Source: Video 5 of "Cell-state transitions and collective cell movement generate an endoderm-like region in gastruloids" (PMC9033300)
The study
The authors grow small 3D aggregates of mouse embryonic stem cells (gastruloids, usually about 50-60 cells seeded per well) in Activin and FGF, give them a 24 h pulse of the Wnt agonist Chiron (Chi) from 48 h after plating, and follow aggregate shape, E-cadherin and T-Brachyury, and cell movements, to study how germ layer territories form.

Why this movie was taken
It is part of the basic description of E-cadherin over time, here during the Chi pulse, from 48 to 72 h after plating. The cells carry E-cadherin tagged with GFP at its own gene (apparently the E-cad-GFP/Oct4-mCherry line). Wide-field epifluorescence, so out-of-focus light is included. Two rows, apparently two aggregates; the rows are not labelled and the caption mentions no untreated control. Left: GFP signal in false colour (apparently blue low, green to yellow high). Right: transmitted light image of the same field. Scale bars 50 µm. No clock is printed and the frame interval is not stated.

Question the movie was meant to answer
What does the E-cadherin-GFP signal of the aggregate do during the Chi pulse, in level and in distribution?

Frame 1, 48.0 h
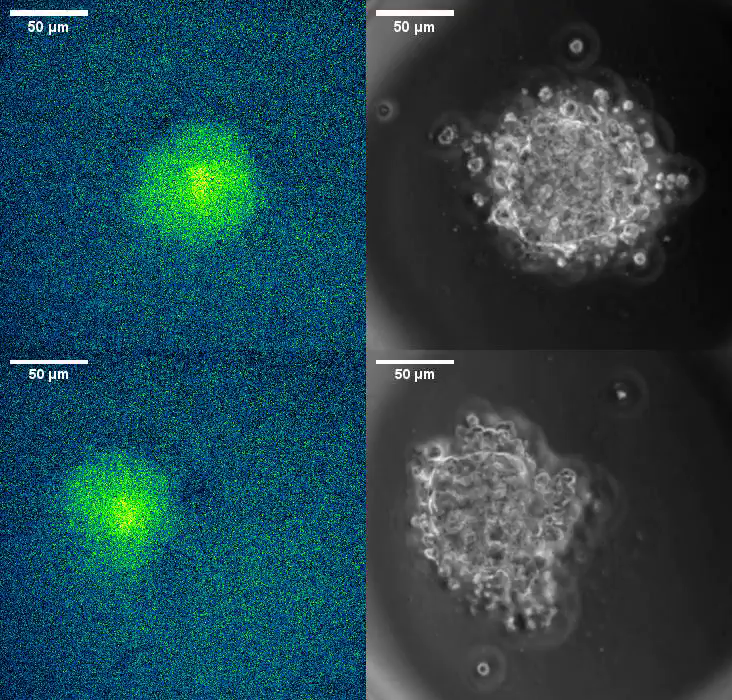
Each aggregate is a ball of mouse embryonic stem cells held together largely by E-cadherin, whose extracellular domains bind between neighbours while its tail links through β- and α-catenin to actin. Chi inhibits GSK3, so β-catenin escapes degradation and can activate Wnt targets, including T-Brachyury. In the embryo, and in many epithelia, this mesendodermal programme accompanies loss of E-cadherin, yet stabilised β-catenin can also join cadherin junctions. The pulse therefore tests whether adhesion falls, holds or rises, and whether it does so evenly or in one region. Because GFP is fused to E-cadherin at its own gene, the signal follows the protein's amount.

At the start of the pulse, cohesion is incomplete. In the upper aggregate, cells have packed into a rounded core about 90 µm across with a partly smooth edge, while rounded cells cling loosely around it; some are probably dying or were never incorporated. The lower aggregate is less regular, with lobes of poorly attached cells. E-cadherin-GFP stands well above background over both cores, somewhat more in the upper one, with little detectable in the loose cells. Its central peak may simply reflect greater thickness in wide-field imaging, so I see no convincing E-cadherin polarity yet.

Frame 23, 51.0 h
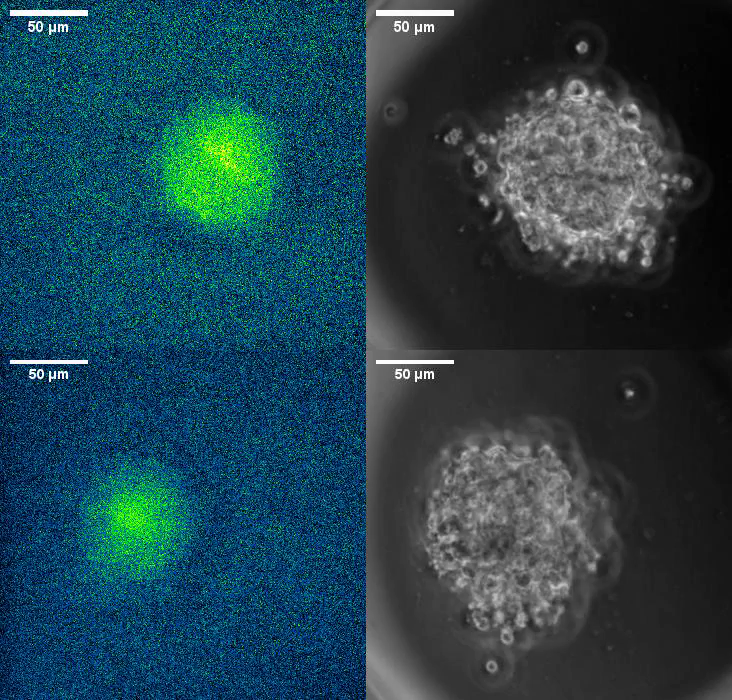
Over the first three hours of Chi, the aggregates keep their E-cadherin and continue to consolidate. In the lower one, the protruding lobe opposite the loose cell cluster is drawn into the main mass within about two hours, leaving a rounder body, though rounded cells still cling to one end. This fits adhesion and cortical tension minimising exposed surface, with cells probably exchanging neighbours as they do so.

The upper core pushes out a shallow smooth bulge on one side at 49.6-50.0 h, draws it back by 50.4 h, and then shifts about 20 µm relative to its loose cells in the last half hour, leaving many behind on one side. It may be rolling or pulling free of them; I cannot tell which.

E-cadherin-GFP in the upper core spreads over a slightly larger area and dims a little at its centre, so its total stays about level, and its brightest spots move without settling at one pole. The lower aggregate's early dimming came with a darker background, so it is not evidence of E-cadherin loss. In other cells, Chi stabilises β-catenin within hours, but cadherin turnover is often slower, so a later response remains possible.

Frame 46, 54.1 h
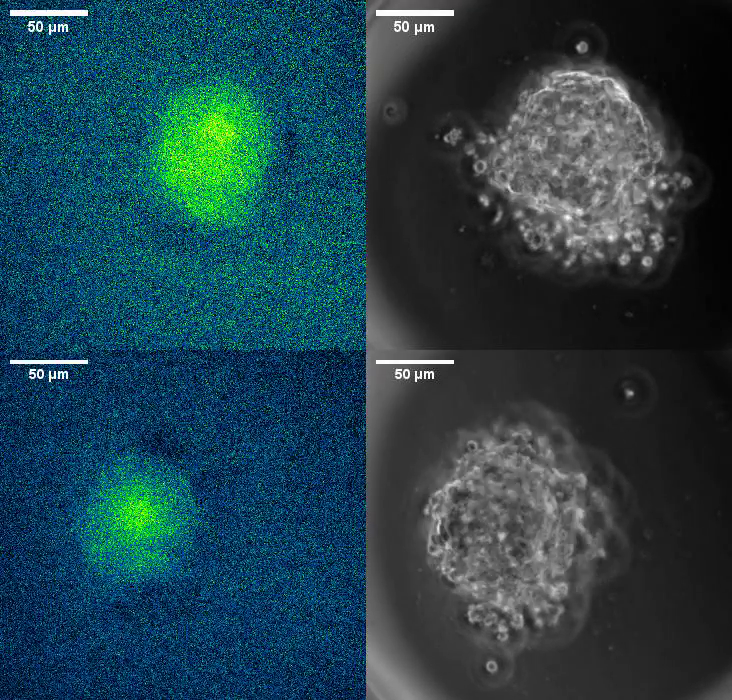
Six hours into Chi, both aggregates still behave as cohesive, mechanically active tissues, with no sign of E-cadherin loss. The upper core shifts away from the main cluster of loose cells around 52.6 h, moves back and rounds up by 53.0 h, then shifts away again by 54.1 h, exposing a smooth edge. The loose cells hardly move, so the core is moving relative to them. This reversal means the earlier shift was not a lasting separation. Actomyosin contraction and cell rearrangement probably drive the shape changes, though rolling could contribute.

The lower core becomes more compact and sharply bounded, while loose cells remain at its margins; they are apparently being excluded rather than incorporated, perhaps because they adhere weakly or are dying.

E-cadherin-GFP stays at about the same level in both cores. The upper core's brightest patch often lies off centre, away from the loose cells, but greater thickness there could explain it. Any Chi-driven β-catenin response has therefore not yet visibly lowered or polarised total E-cadherin.

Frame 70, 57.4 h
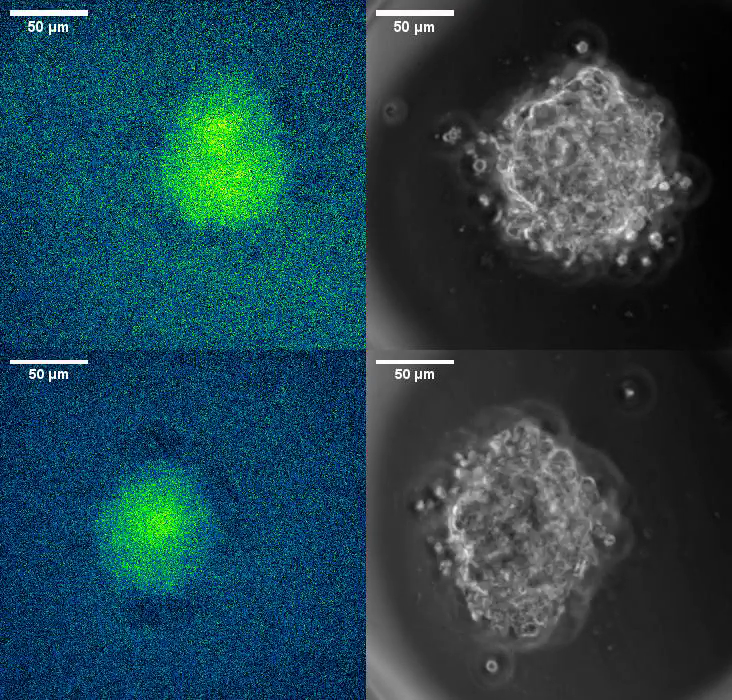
Nine hours into Chi, the aggregates keep remodelling their surfaces while total E-cadherin stays roughly steady. The upper core moves back over its loose cells by 54.6 h. From about 56.3 h the boundary between them blurs, and by 57.4 h fewer separate round cells remain there. The core may be spreading over these cells or taking some in. On the opposite side, a blunt bulge forms from 56.8 h, probably through local cell rearrangement or uneven cortical tension.

The lower aggregate loses its smooth rim and becomes longer and rougher, perhaps as cells at its ends join the main mass or as it turns. Its E-cadherin-GFP peak brightens slightly up to about 55.7 h and is back at its earlier level by 56.1 h, a passing change that compaction or turning of the core could give.

E-cadherin-GFP follows the upper bulge, giving a two-lobed outline, and is a little weaker at the centre but spread over a larger area. In both aggregates, signal remains weak over the margin where loose cells meet the core. Those cells may carry little E-cadherin, or the layer may be too thin to detect. This is not yet convincing polarisation within the core.

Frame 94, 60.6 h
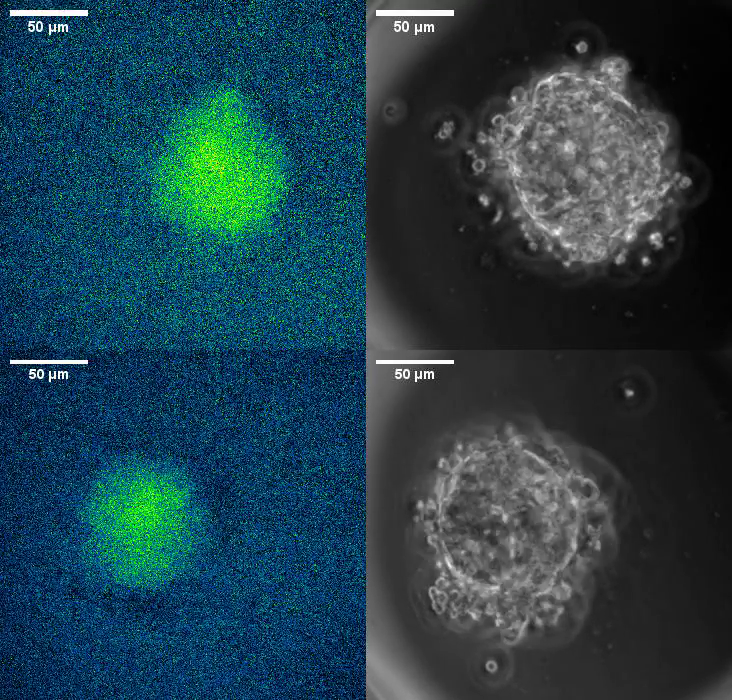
Halfway through the Chi pulse, both aggregates remain cohesive and return to compact, near-spherical shapes, with no fall in total E-cadherin and perhaps a slight rise as the cores grow. The upper core's blunt bulge is reabsorbed as the core rounds up by 57.9 h; the core then shifts off its loose cells, doming outward on the far side by 58.6 h, and moves back over them by 59.5 h. Because those cells reappear as a distinct layer at 57.9–58.4 h, the blurring at 57.4 h was probably mostly the core lying over them, not taking them in.

In the lower aggregate, the rough, elongated mass resolves into a smooth-edged core, first clear at 58.2–58.6 h and again, after the edge blurs, from about 59.8 h, leaving a crescent of rounded cells at one end. Stronger cohesion and cortical tension in the core could sort weakly adherent cells outward, although rotation could also expose them.

E-cadherin-GFP stays concentrated over each core. The upper signal becomes teardrop-shaped by 60.6 h, pointing towards a small new surface bud, but the lower core's peak remains central. This looks like changing tissue shape and thickness, not lasting E-cadherin polarity.

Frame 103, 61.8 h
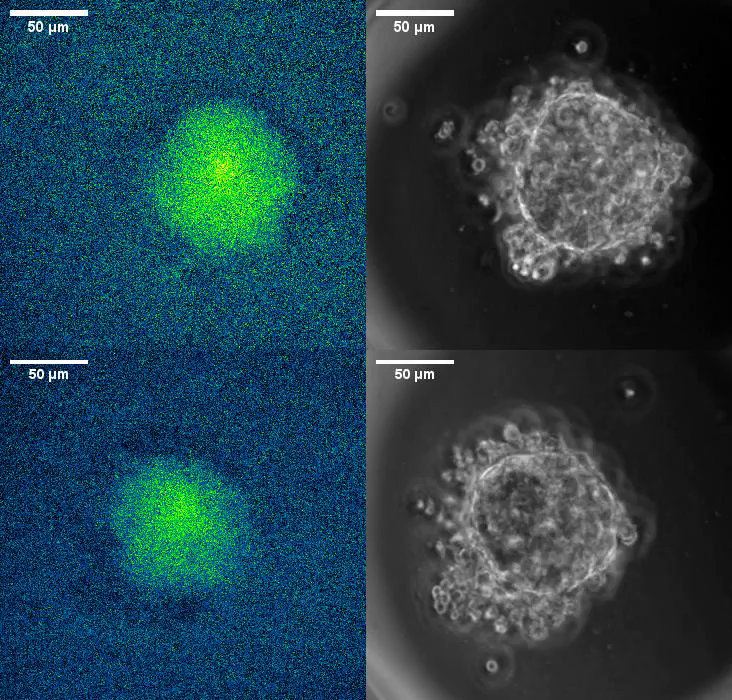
Nearly 14 h into Chi, both cores still behave as single cohesive tissues, and total E-cadherin has not visibly fallen. The upper core reabsorbs its bud between about 61.0 and 61.4 h, and the E-cadherin-GFP outline rounds up with it, confirming that the teardrop was a passing shape. A clump of rounded cells then appears at its opposite margin by 61.6–61.8 h. They may have been shed, carried there by rotation or uncovered.

The lower core drifts slowly, then shifts roughly 10 µm within the last quarter hour, widening the exposed layer of loose cells behind it and covering or displacing most of those ahead. E-cadherin-GFP travels with the core and leaves little detectable signal over the exposed cells. This makes them more likely to be E-cadherin-poor or weakly attached, though a thin layer would also look dim. The upper peak is slightly brighter and more central, but that could reflect greater thickness as the core rounds, so I see no polarity.

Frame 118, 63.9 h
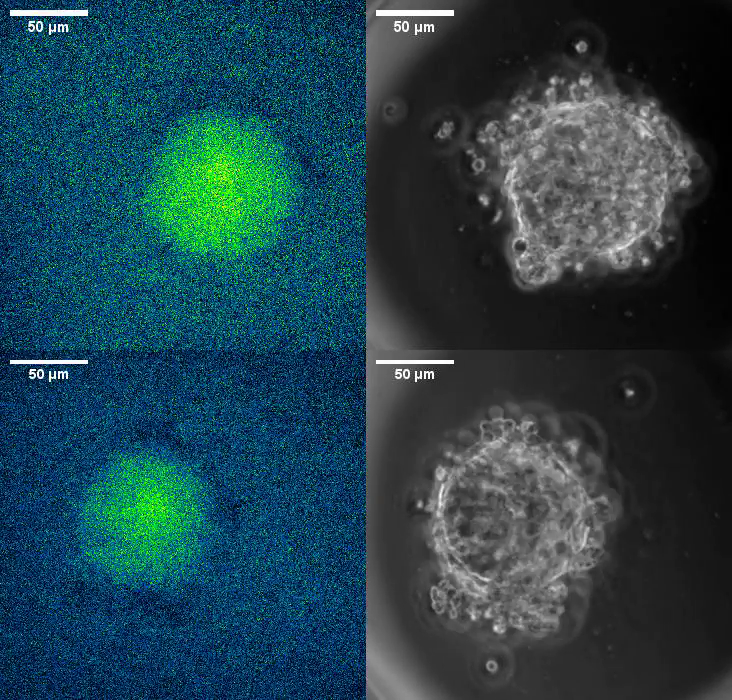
Nearly 16 h into Chi, the cores still move and change shape as single cohesive tissues, and their E-cadherin is not yet clearly falling and does not become polarised. The lower core makes the largest move, about 20 µm, mostly between 62.5 and 62.9 h, covering many loose cells ahead of it. Small groups of rounded cells stay on its edge as it moves, and one group projects from its surface at 62.9 h before flattening against it by 63.5 h. Other loose cells barely move, so not all are equally detached. Rotation of the core, driven by uneven actomyosin tension or cell rearrangement, would carry attached cells around it, but I cannot exclude passive rolling.

The upper core shifts slightly and returns, ending with a straighter edge that meets the neighbouring clump. E-cadherin-GFP follows both cores, with central peaks and little signal over the clumps. The lower signal holds; the upper spreads over a larger area and dims by about a tenth at its centre, with its total still near the highest so far. The cells therefore probably retain enough adhesion to rearrange without dispersing, although total GFP cannot show how much is at junctions.

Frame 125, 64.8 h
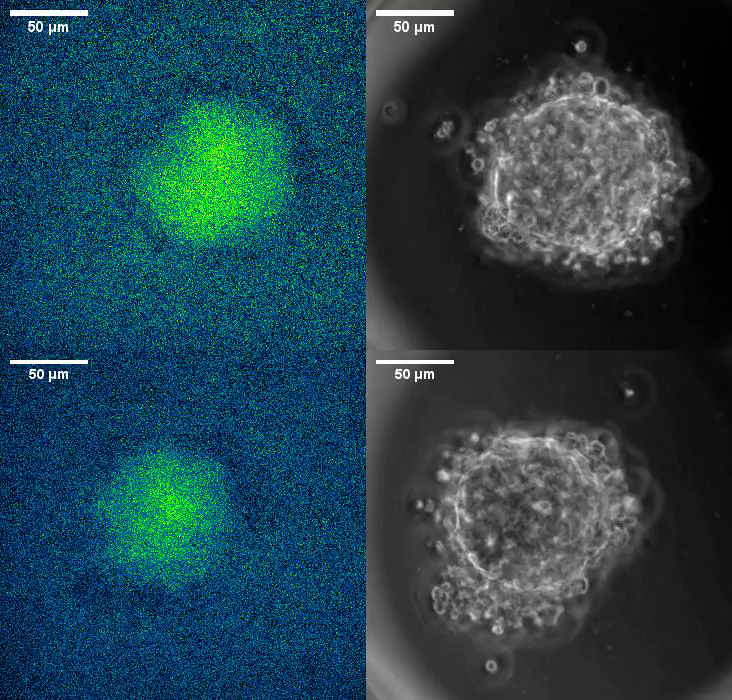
Nearly 17 h into Chi, both cores appear to rotate, carrying weakly incorporated cells around their surfaces, while their E-cadherin-GFP begins to fall. In the lower aggregate, a small group of rounded cells travels roughly 50 µm around the rim as the core's centre shifts only 10–15 µm. The core moves back off the loose cells it had covered, re-exposing them, while several nearby cells stay put. In the upper aggregate, the neighbouring clump moves some 35–40 µm around the margin, its protruding corner flattening as it goes.

Because these cells move much farther than the cores, rotation now looks more likely than simple sliding, though surface cell migration remains possible. Uneven cortical tension or cell rearrangement could drive the rotation, but so could passive rolling.

E-cadherin-GFP moves with each core and becomes about a tenth dimmer in both at nearly the same time, against an unchanged background. A steady lamp makes reduced E-cadherin possible, though bleaching or focus could also contribute. The upper signal becomes slightly angular and the lower peak stays near the centre, giving no evidence of lasting polarity. Cohesion survives, although the junctional share of E-cadherin remains unresolved.

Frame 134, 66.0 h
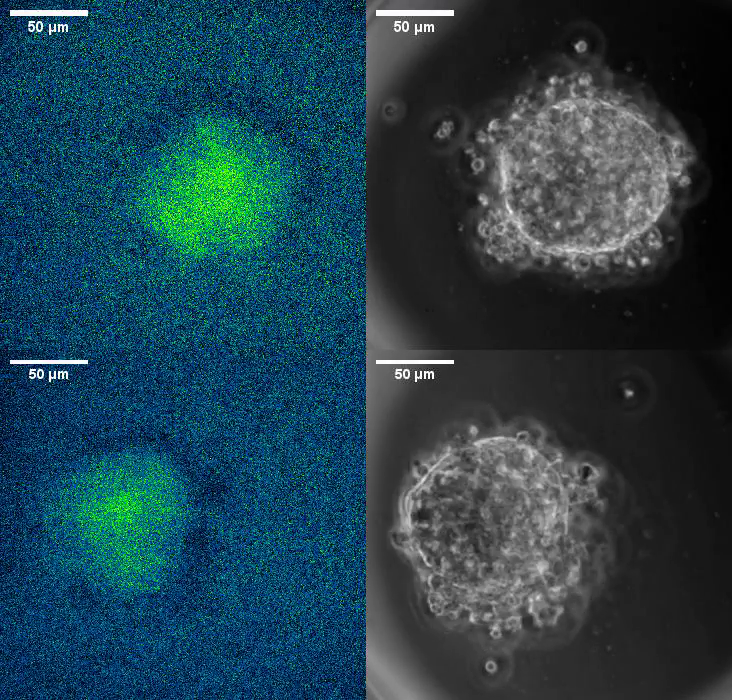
The lower core makes its largest displacement so far while staying one cohesive tissue, even as its E-cadherin-GFP falls by about a fifth within this interval. Its centre moves about 25 µm, with one step before 65.1 h, slower drift and another step after 65.9 h. The core covers or pushes aside the rounded cells ahead of it. Many cells on the trailing side follow it, while much of the cluster alongside stays put. This mixture suggests uneven attachment to the core. Internal tension could drive rolling, but passive settling in the well remains possible.

The upper core moves much less and regains a smooth, rounded edge by 65.9 h, probably as cohesion and cortical tension pull its surface cells together. Its signal is lobed at 66.0 h and also somewhat dimmer than before the decline began.

The background stays flat, so a lamp change does not explain this. In flat cultures given Activin and Chi, ES cells entering mesendoderm lose E-cadherin from the membrane (PMC4171571), and these cells may be starting the same change; bleaching or focus could also dim them. Neither core shows a lasting pole.

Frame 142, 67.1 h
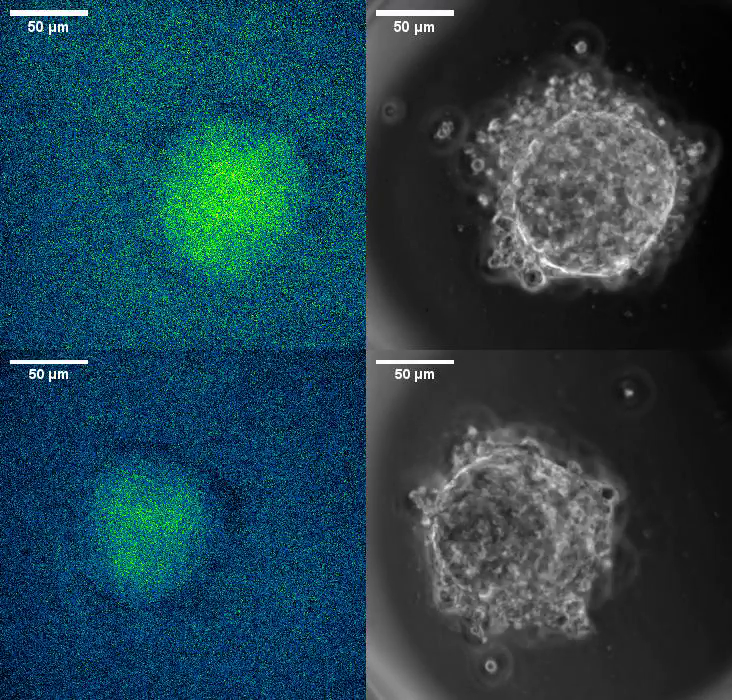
The lower core gives back part of its earlier move, so its displacement looks like another reversible shift. It returns about 15 µm toward the cells it had left behind, mostly before 66.4 h. Its smooth rim is hard to follow at 66.4-66.7 h, then reappears on the side it is leaving. Across the core, the attached layer becomes angular, with corners drawn out by 67.1 h. Uneven cortical tension pulling on anchored cells is one possible cause; rotation bringing different cell groups into profile is another.

The upper core rounds up and drifts about 10-15 µm, exposing more loose cells behind it. A large rounded cell protrudes from the clump at its leading margin by 67.0 h; it may be dividing, dying or simply uncovered.

E-cadherin-GFP in the upper core rounds up with the tissue, so the lobed outline at 66.0 h was transient, but its level stays well below that of 62 h. In the lower core it follows the shift, stays weak over the angular layer and keeps falling, to roughly two thirds of its 62 h level by 67.1 h. Nineteen hours into Chi, both cores carry less signal than at midpulse, with no lasting pole.

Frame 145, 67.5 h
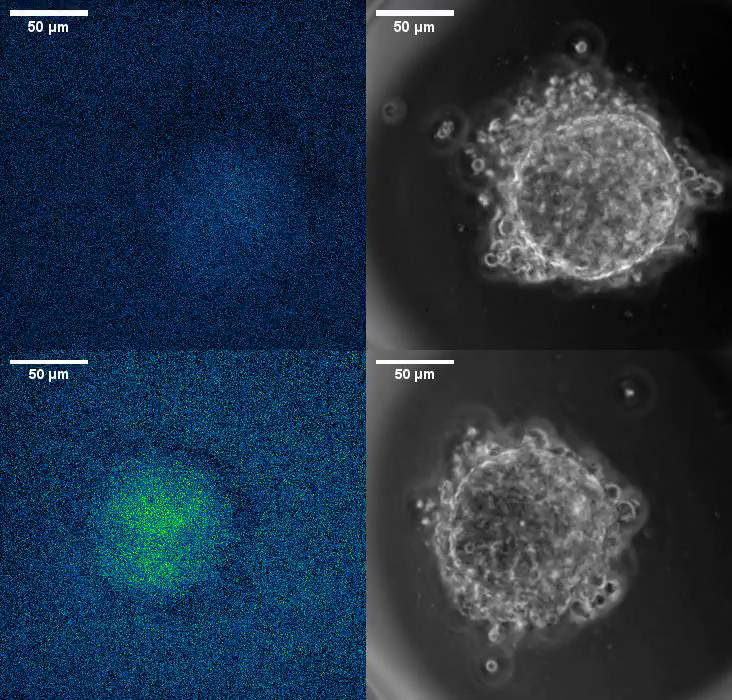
The upper aggregate's sudden E-cadherin-GFP dimming is unlikely to be E-cadherin loss. The signal is still clear at 67.3 h, then falls almost to background by 67.5 h, but the cell-free background falls with it while the core stays round and sharply bounded. Such a uniform drop in about 12 minutes points to altered illumination or detection. The lower aggregate, imaged in the same round, keeps its signal and background within their usual scatter, so the fault is confined to the upper field.

Both tissues keep remodelling. The lower aggregate's drawn-out corners shorten by 67.3 h, and a rounder, smooth-edged core reappears by 67.5 h, shifted about 10 µm over the angular layer. The corners were therefore transient; released surface tension or rotation could explain their loss. Rounded cells remain around the rim.

Rounded cells on one side of the upper core move some 20–25 µm along its margin and project outward, while the core barely shifts. This again fits rotation or local surface-cell movement, with cohesion intact.

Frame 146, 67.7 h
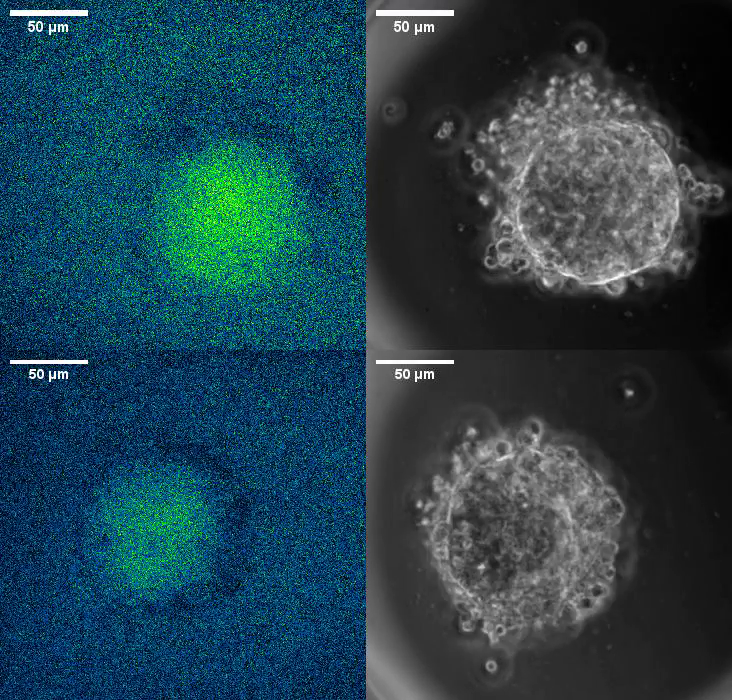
The upper aggregate did not lose its E-cadherin at 67.5 h. Its GFP signal returns across the whole core within about 12 minutes, far too fast for new protein to be made and mature, and the cell-free background returns with it. The dropout therefore reflects altered illumination or detection. The signal comes back to the level just before the dropout, which is about a quarter below midpulse, so the slower decline over the preceding hours is separate from it. The recovered signal fills most of the upper core as a rounded, single mass, with no convincing pole.

The upper core barely moves, and rounded cells still project from its margin, so cohesion persists. In the lower aggregate, one side of the core now has an inner boundary, which exposes a broad layer of angular and rounded cells beyond it. The opposite rim and the E-cadherin-rich mass hardly move, so surface cells, or a turn of the core, probably create the new boundary. E-cadherin-GFP there changes little and stays weak over this layer, which may be E-cadherin-poor or simply thin.

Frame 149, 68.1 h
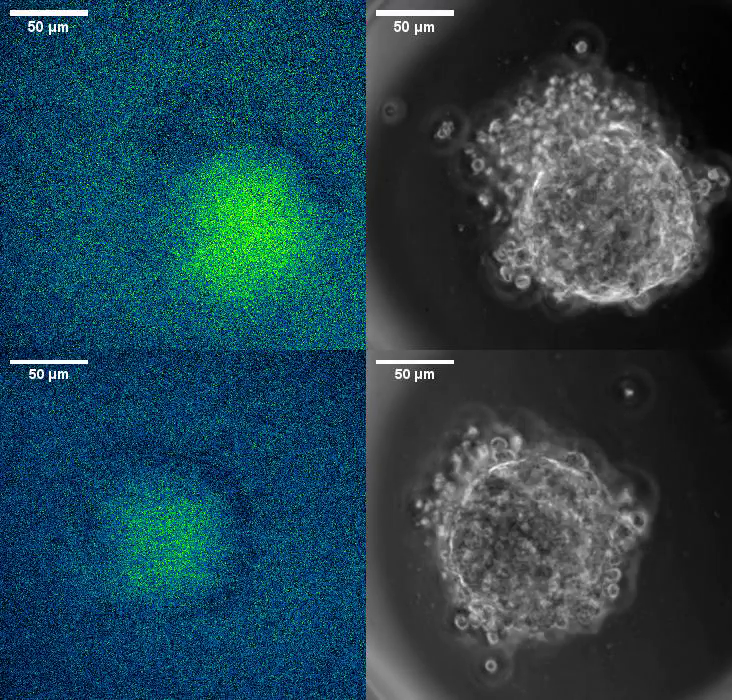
Twenty hours into Chi, both cores move again as whole tissues and keep detectable E-cadherin, although less than at midpulse. The upper core hardly moves until 67.9 h, then shifts about 10-15 µm away from its main loose-cell cluster, uncovering more of it. The core spreads over the small group of cells ahead of it, and an inner boundary appears near that leading edge. Rounded cells beside the trailing edge stay nearly in place, so they are only weakly coupled to the core. Rotation or rolling driven by uneven cortical tension could produce this, though passive settling remains possible.

In the lower aggregate, the inner boundary persists at 67.9 h but is lost by 68.1 h, as a rounder core extends over the exposed layer. Its E-cadherin-GFP mass shifts roughly 10 µm the same way, so here the core itself probably moves, not just surface cells.

Both GFP signals follow their cores and hold through these minutes, at roughly three quarters (upper) and three fifths (lower) of their midpulse levels. The off-centre positions within the aggregates reflect where the cores sit, not a pole forming within them.

